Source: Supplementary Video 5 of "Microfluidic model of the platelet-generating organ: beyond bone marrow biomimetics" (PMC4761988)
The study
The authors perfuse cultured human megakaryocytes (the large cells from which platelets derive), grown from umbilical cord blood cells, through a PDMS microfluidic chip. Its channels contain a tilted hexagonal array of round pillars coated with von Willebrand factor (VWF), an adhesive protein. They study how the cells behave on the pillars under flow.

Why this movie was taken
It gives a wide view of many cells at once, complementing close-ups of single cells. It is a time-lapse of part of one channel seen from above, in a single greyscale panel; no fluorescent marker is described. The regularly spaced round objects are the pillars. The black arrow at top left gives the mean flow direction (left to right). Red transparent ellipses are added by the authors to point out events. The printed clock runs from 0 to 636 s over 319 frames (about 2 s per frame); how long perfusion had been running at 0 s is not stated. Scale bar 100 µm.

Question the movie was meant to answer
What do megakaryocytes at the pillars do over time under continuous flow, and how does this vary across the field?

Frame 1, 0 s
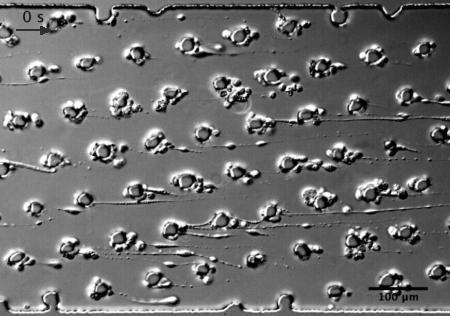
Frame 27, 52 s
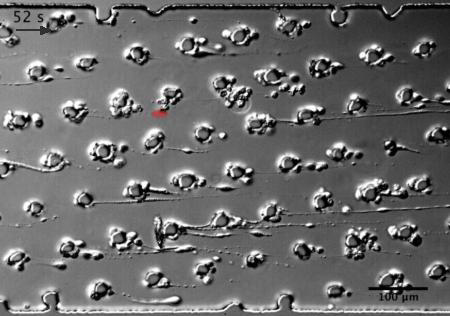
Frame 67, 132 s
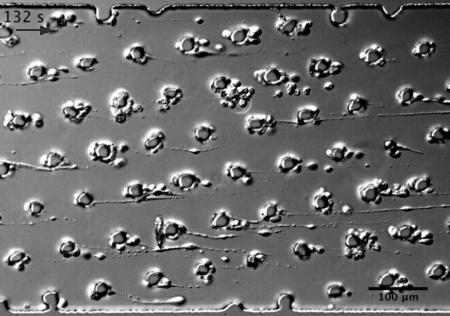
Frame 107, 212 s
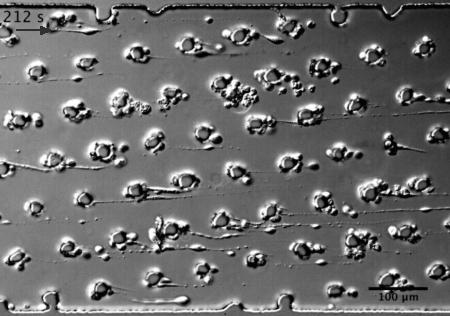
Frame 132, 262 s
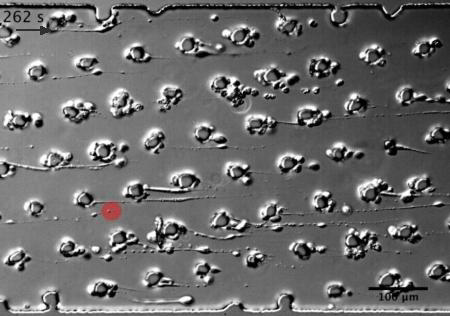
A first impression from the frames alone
The largest mass often leads downstream on a thin thread, so some 'proplatelets' may be tethers behind a moving cell body. Seen: on many strands the bulkiest part (bulb, spindle or lobe) lies at or near the downstream end, with a thinner, sometimes unresolved thread back toward a pillar. The classical picture is the reverse: an anchored cell body extends thin processes with small tips. Known: under high shear, platelets bound to VWF through GPIb can pull thin membrane tethers from their adhesion sites. Inference: some megakaryocytes may detach their body and hang from membrane tethers, which would explain fast elongation, elastic recoil and sudden total loss better than microtubule-driven growth. The label-free image cannot show where the nucleus lies.

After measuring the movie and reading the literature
Megakaryocyte bodies slide downstream on stretched threads
In this chip the bulky part of some platelet-forming cells leaves its pillar and travels downstream on a strand (followed in 3 cells of one close-up movie), but it rarely sits at the very tip (4 of 30 strand views, 3 of them one object), and the paper already says the main cell body can lie "further down the floating filament".

The tests that would decide the mechanism, a live DNA label, a tubulin label, and GPIb or microtubule blockade, cannot be run on these unlabelled movies. What can be checked is where the bulk of each strand lies and how it moves.

The count goes against the first reader's wording. In 30 strand-views the thickest point was at the downstream tip in 4 (two distinct objects), mid-strand in 22 and near the upstream end in 4. Objects recur, so this is descriptive, but the mass does not usually lead.

Displacement of the bulk is nevertheless real. The lower-wall bulb rounds from a club to a sphere as its tail thins, speeds up from about 0.08 to 0.27 µm/s, reaches about 3.5 µm/s when its tail end lets go, and is lost near frame 226. The upper-wall shaft also travels, but with a process ahead of it. In Video 3, three of three tracked bulges left the neighbourhood of a pillar and moved 78, 226 and 137 µm at 11 to 25 µm/min, with thread on both sides. They were chosen because they could be followed. Video 1 repeats one of them; Video 2 shows the classical layout.

Is the thread a membrane tether? In the one Video 3 cell measured it looks several micrometres wide, blur included. A sub-pixel test gave a mixed answer: on the lower bulb's tail, speed rises with distance downstream, as in a stretching strand (Spearman 0.94 and 0.90, n=6 and 5), but the two other strands showed no significant gradient. Stretch is therefore shown for one of three. The supplement shows a smooth cylinder turning into beads. Tethers are unlikely in general but not excluded where the link is unresolved. That the bulge holds the nucleus is inferred.

The source paper already reports the core point: the main cellular body can be attached to the pillar or lie further down the floating filament, and Figs 2c and 3a show it. It also credits fast elongation to an interplay of microtubule growth and flow. Fig. S6 shows that strands are far fewer without VWF, which fits VWF anchoring but does not separate tethers from strands. Related papers show threads with central bulges on VWF and large, sometimes nucleus-bearing, protrusions in marrow.

Verdict: real displacement, overstated as to position, already in the source paper; only the measurements are new.

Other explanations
1. Membrane tethers pulled from GPIb-VWF bonds (first reader): about 10% as the general case. FOR: some links are unresolved, yet the mass creeps at 0.1-3 µm/s instead of being swept off; the lower bulb accelerates as its tail thins; two of three strands failed to show stretch. AGAINST: micrometre-wide threads in the one Video 3 cell measured; the lower bulb's own tail stretches along its length, as a strand would, though a tether attached further upstream is not excluded; Fig. S3a shows a necklace forming from a smooth cylinder. DIC width cannot exclude thin links between beads.
2. Classical layout, body at the pillar: true of some cells (Video 2; 4 of 30 strand-views), not all.
3. Bulges are large proplatelet fragments, some recaptured downstream as the paper describes: 30-40% for small main-movie spindles; unlikely for the 3 Video 3 cells, followed from the pillar.
4. Cells or fragments rolling on VWF-coated floor or ceiling: possible for isolated round objects and for the bulb after frame 210; poor for strands with thread on both sides.
5. Artefact (drift, splice, overlay): not found for the main objects.

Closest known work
Nearest: PMC4761988 (source; opened). It states the same observation and shows it in figures. Left as new: only the numbers here (body travel in 3 cells, the 30-view census, the stretch gradient on 1 of 3 strands).
PMC3667798 (opened at matching passages): same group; proplatelets on VWF under flow, including 'an elongated thread linking one or two bulges in the center', with microtubules visible; differs in being blood platelets and proplatelets, not megakaryocytes.
PMC6211653 (opened at matching passages): mouse marrow; most megakaryocytes enter sinusoids as large protrusions without microtubule bundles, and in one cell most of the nucleus had crossed; differs in tissue and mechanism.
PMC5481742 (abstract opening only): GPIb-dependent megakaryocyte transmigration.
Dunois-Lardé 2009 (Blood): cited by the group, not opened. A tether search found nothing on megakaryocytes.

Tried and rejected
Claim that masses usually lead at the tip: 4 of 30, rejected. Coarse bead speeds in a check had suggested stretch on two strands; sub-pixel tracking confirmed only the lower bulb's tail, 1 of 3, so the wider stretch claim is withdrawn. In a check, upper-strand speeds at frame 276 were nearly uniform and at frame 299 not monotonic. Width counts in a check were contaminated by pillar cells; a check replaced them, but its tail position is threshold-dependent. A check speeds used the wrong frame interval, corrected in a check. One body width in a check (5.8 µm, frame 613) was no wider than the adjacent thread (7.5 µm), so the width measure is noisy. Off-strand control points were not all at zero (0.126 and -0.063 µm/s). Searches for tether and strand-mechanics papers gave nothing closer.

